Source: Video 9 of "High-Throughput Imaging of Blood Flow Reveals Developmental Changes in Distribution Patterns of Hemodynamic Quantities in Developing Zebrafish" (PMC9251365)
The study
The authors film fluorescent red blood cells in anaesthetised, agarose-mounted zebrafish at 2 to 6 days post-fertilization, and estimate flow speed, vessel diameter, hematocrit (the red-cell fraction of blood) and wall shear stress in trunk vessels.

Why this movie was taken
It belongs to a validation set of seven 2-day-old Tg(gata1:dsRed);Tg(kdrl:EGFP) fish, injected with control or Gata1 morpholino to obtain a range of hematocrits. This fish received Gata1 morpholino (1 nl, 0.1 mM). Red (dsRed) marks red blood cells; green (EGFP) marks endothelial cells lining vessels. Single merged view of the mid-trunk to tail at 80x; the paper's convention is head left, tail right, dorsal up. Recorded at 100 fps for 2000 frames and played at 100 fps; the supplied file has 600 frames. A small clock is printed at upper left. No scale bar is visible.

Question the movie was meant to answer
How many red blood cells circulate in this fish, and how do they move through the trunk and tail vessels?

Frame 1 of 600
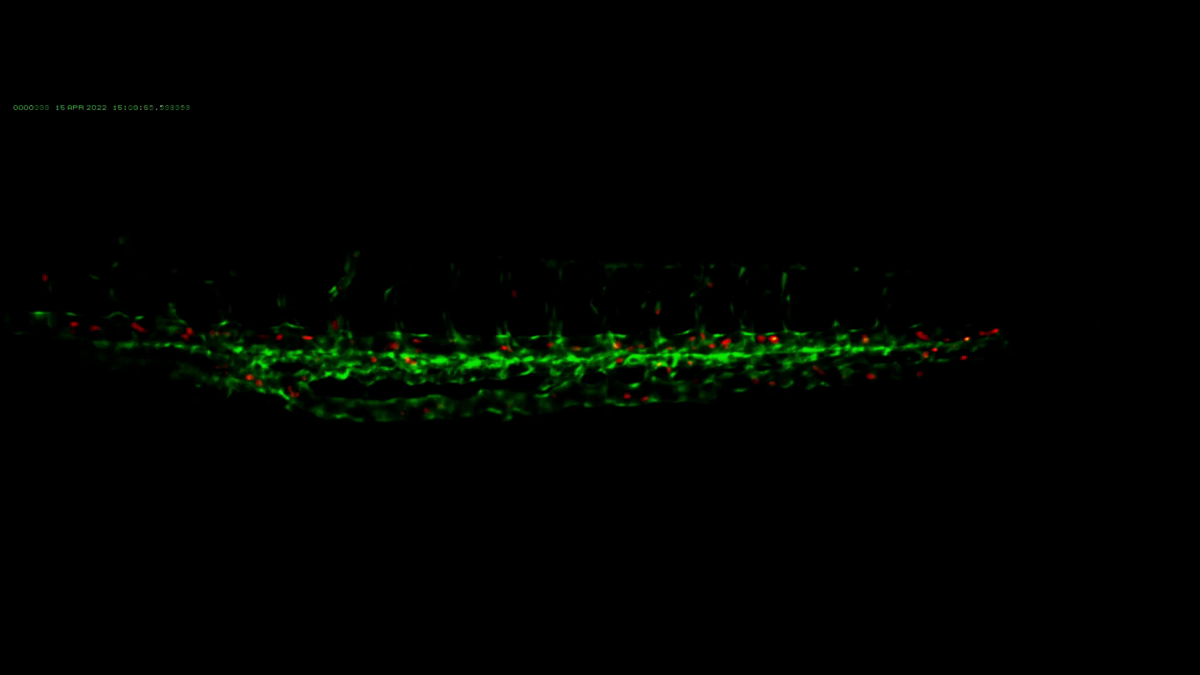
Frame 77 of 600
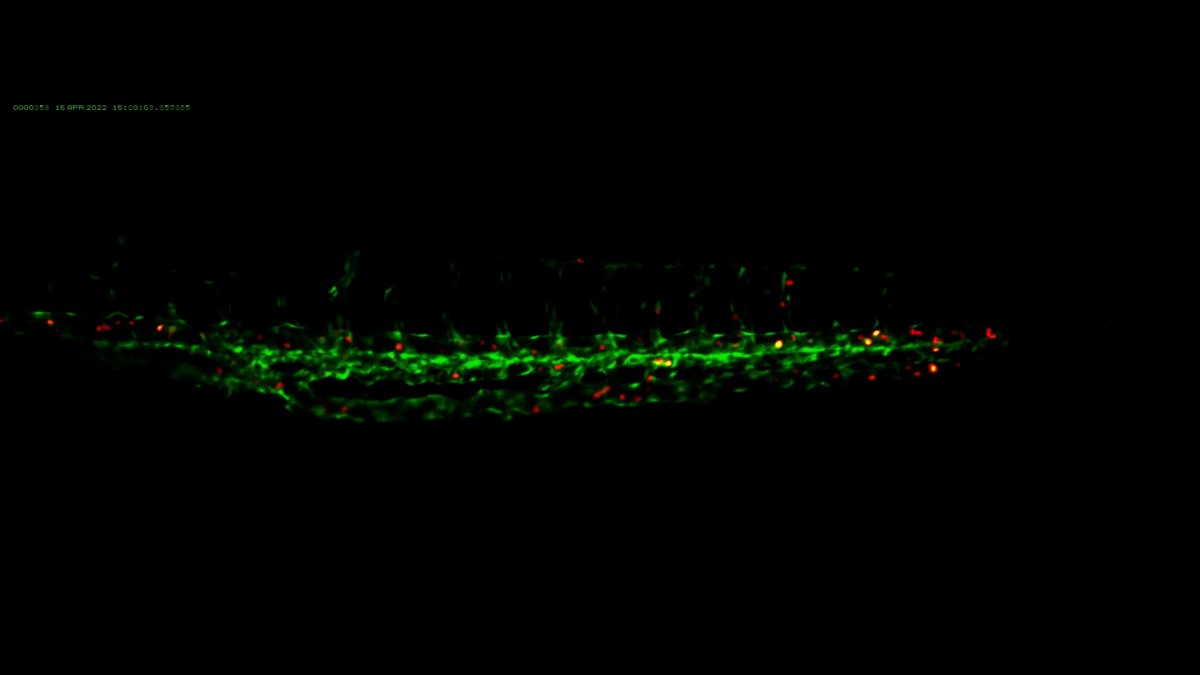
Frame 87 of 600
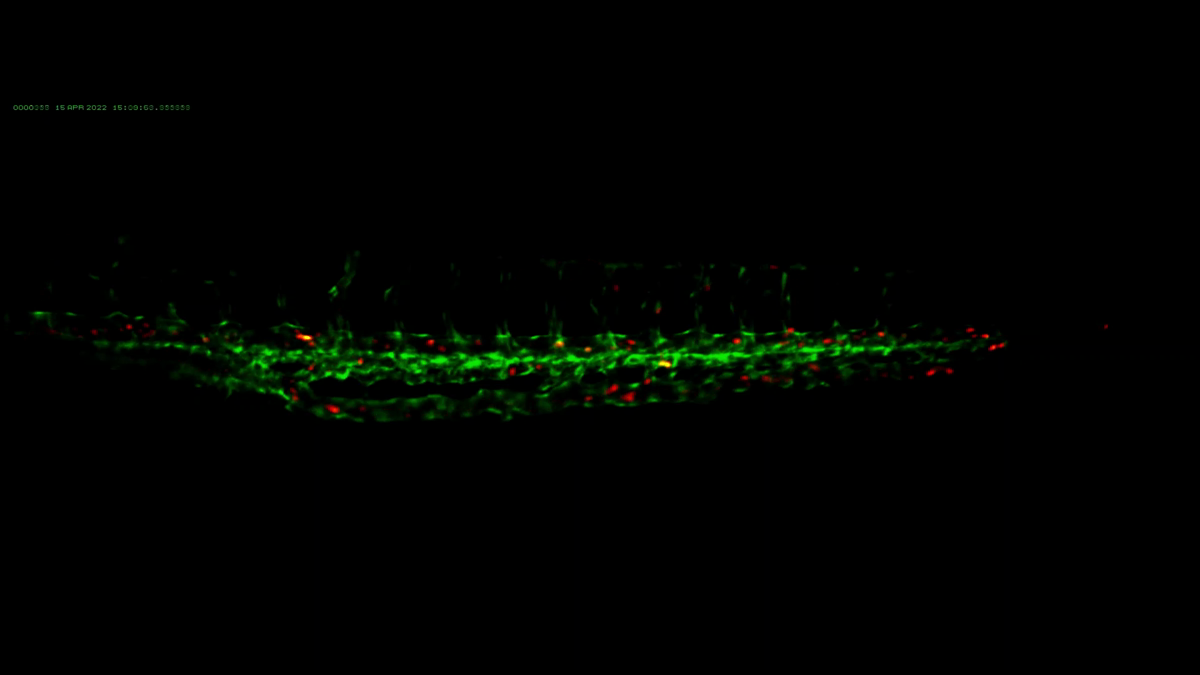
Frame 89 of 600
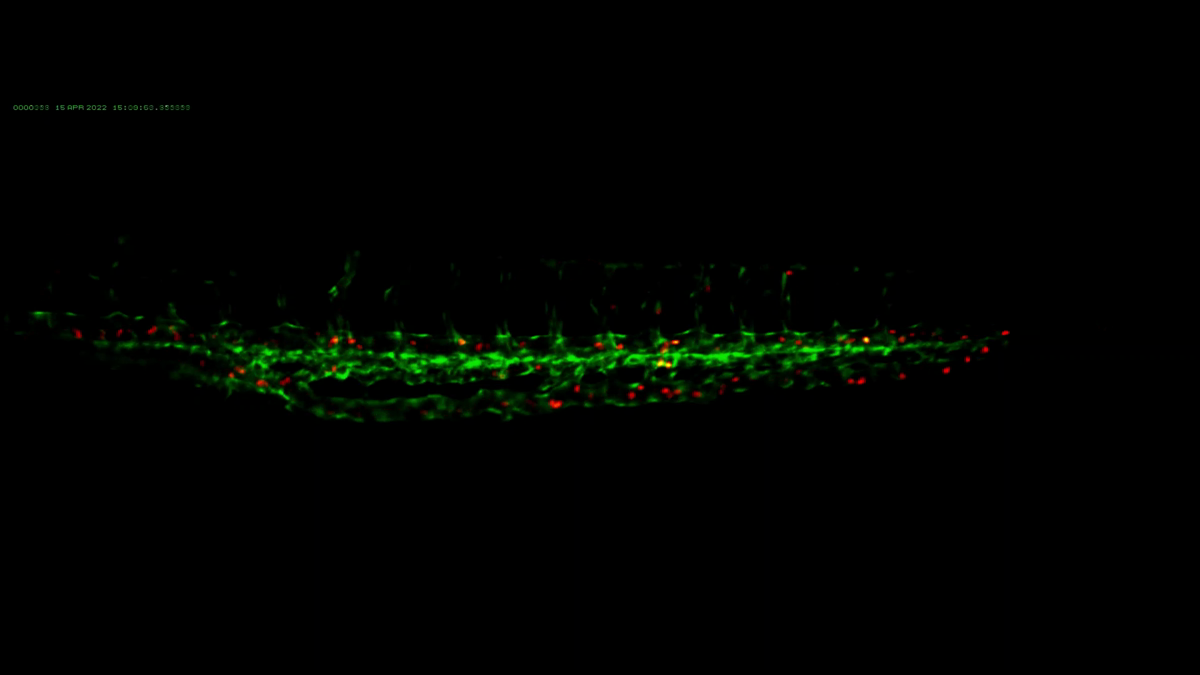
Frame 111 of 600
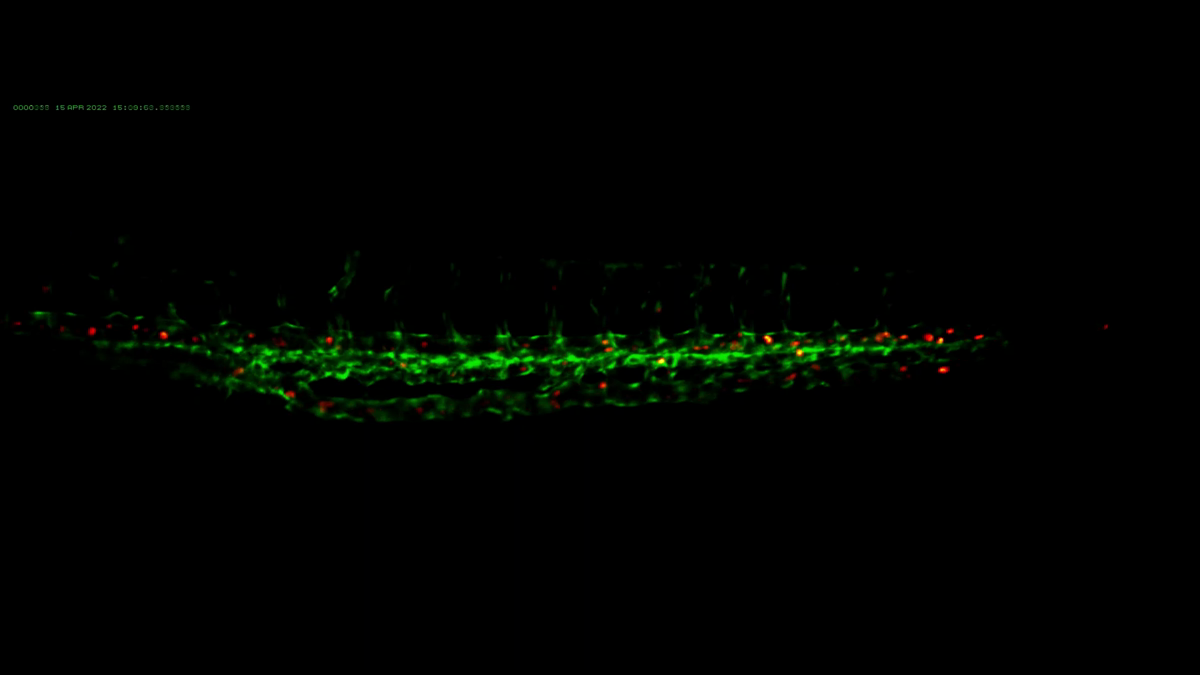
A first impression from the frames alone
A red cell rocks in place for about 7 s in a vessel that later carries cells upward, then leaves downward into the aorta. Seen: one dsRed cell keeps its place from the first frame, rocks with each beat, and slides down to the aorta at about 7.2 s. A later cell climbs the same vessel from the aorta. Pulsatile pressure with almost no net flow, followed by exit against the later direction, is odd for a settled artery. Established: around 2 days, venous sprouts connect to some intersegmental vessels, which can briefly join both aorta and vein before becoming artery or vein. Inference: this vessel may be in that state, with a near-stagnant point whose net flow is close to zero or can reverse. A plain narrowing with poor driving pressure is the main alternative.

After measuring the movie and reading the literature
A held red cell slides down, then returns
In one tail vessel of a 2-day-old zebrafish, a red blood cell hung almost still for about 7 seconds, slid down to the vessel's foot, waited about 1.5 seconds and then almost certainly climbed the same vessel again, and its slow dips during the hold mostly coincided with other red cells lodging just beneath that foot.

Intersegmental vessels carry blood from the aorta up to the dorsal vessel or back down to the vein. In this anaemic fish, one red cell hangs in the lower part of such a vessel from frame 1 to about 214, roughly 7 s, with no net drift and with rocking close to the heart period. The wall is still. That part of the first reader's observation is right.

Its ending is not. The cell slides down over frames 215-230, parks at the vessel's foot for about 1.5 s while aortic cells pass, and a cell then rises from the same spot. The supposed later cell is almost certainly the same one. It pauses near its old level and goes over the top. The second cell also climbs, so both cells that made progress went upward (2 of 2). The vessel behaves as a slow artery with a passing reversal.

I then asked what the slow dips follow. For this cell they follow red cells lodging just under the foot. That point is the best in the field and beats all 26 shifted controls, and the relation holds in both halves of the hold. Counted, the cell sank in 6 of 8 lodgings and rose after 5 of 8 clearances; a lower threshold gives 4 of 8 and 5 of 8. Five lodged cells were seen to leave ventrally toward the venous plexus. A foot shared by aorta, vein and vessel would explain this.

The evidence against is substantial. Two of eight dips had no lodged cell. The second cell in the same vessel showed the opposite sign (r about -0.56), though it barely moved. Three held cells in Videos 10 and 6 showed no coupling, and a neighbouring cell gave none. So the coupling is seen for one cell; the pressure mechanism and the double connection are inference from a single projection, and vessel fate is untested. A narrowing with poor driving pressure explains the hold at least as well.

Holds are not peculiar to this fish: 2 of 4 other movies, including a control, show them. The source paper does not describe any of this in the text, section 3.5 or Figures S4, S5 and S8. Transient perfused shunts (PMC6737902) and red-cell plugging (PMC5747476) are both published. What remains is one cell's hold, retreat and return: a new case of a known kind.

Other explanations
1. Narrowing plus changing DLAV or aortic pressure, no venous link (about 45%). For: explains both cells' pauses, and failure of the coupling in the second cell and in 3 of 3 cells of other fish. Against: gives no reason for a field-best site under this foot.
2. Plug at the aortic mouth of an ordinary artery, the ventral path being a separate overlapping vessel (about 15%). For: single projection. Against: the lodged cells themselves drop ventrally.
3. Aortic rhythm drives both (about 5%). Against: partial r unchanged at 0.64; height against aortic speed 0.13.
4. Codec artefact or drift (under 5%). The wall is steady; the clearances at 51, 74, 178 and 204 are not at the 30-frame steps seen in the kymographs, though compression may sharpen jumps.
5. A different cell climbs at 275 (about 7%). Against: the parked cell is seen from 231 to 275 and the spot is empty afterwards.
6. Debris or an adherent non-red cell (about 5%). Against: it later passes over the top.

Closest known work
Nearest anatomy: PMC6737902 (opened by passages): at least 77.5% of future arterial intersegmental vessels are transiently joined to a venous sprout, forming a lumenised, perfused shunt. Same: the connection proposed. Differs: the passages concern vessel fate and endothelial polarity, not a held red cell.
Nearest physics: PMC5747476 (opened by passages): red cells nearly block fine trunk vessels and feed back on pressure and flow. Same: plugging in this network. Differs: no retreat and re-ascent in the passages read.
PMC6294260 (opened, abstract-level passage only): vessels joined to the vein become veins. PMC10721208 (opened by passages): modelled pulsatile pressure drop across these vessels; no stall in passages read. PMC3795766 (abstract only): flow changes during pruning in the eye.
Left as new: one cell's hold, retreat to the foot and return, with dips tied to lodging below.

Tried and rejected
First tracker contaminated by the aorta; replaced. Faint second spot at (708,286): r 0.39 with the aorta below it, under its control maximum 0.57. Other aortic sites outside the foot: r 0.22 or less. Coupling in Video 10 (two cells) and Video 6 (one): null; those holds are short (50-112 frames) with small movement (SD 0.4-1.3 px), so the nulls are weak. Lag of 3 frames was chosen on the same data; lag 0 also holds in both halves. The event-count null was run at threshold 25 only. Printed clock unreadable in my crop. No near-duplicate consecutive frames found. Video 6 x675-700 shows cells rising from the base of a mainly downward vessel and falling back, so reversals of this general kind also occur in a control fish.

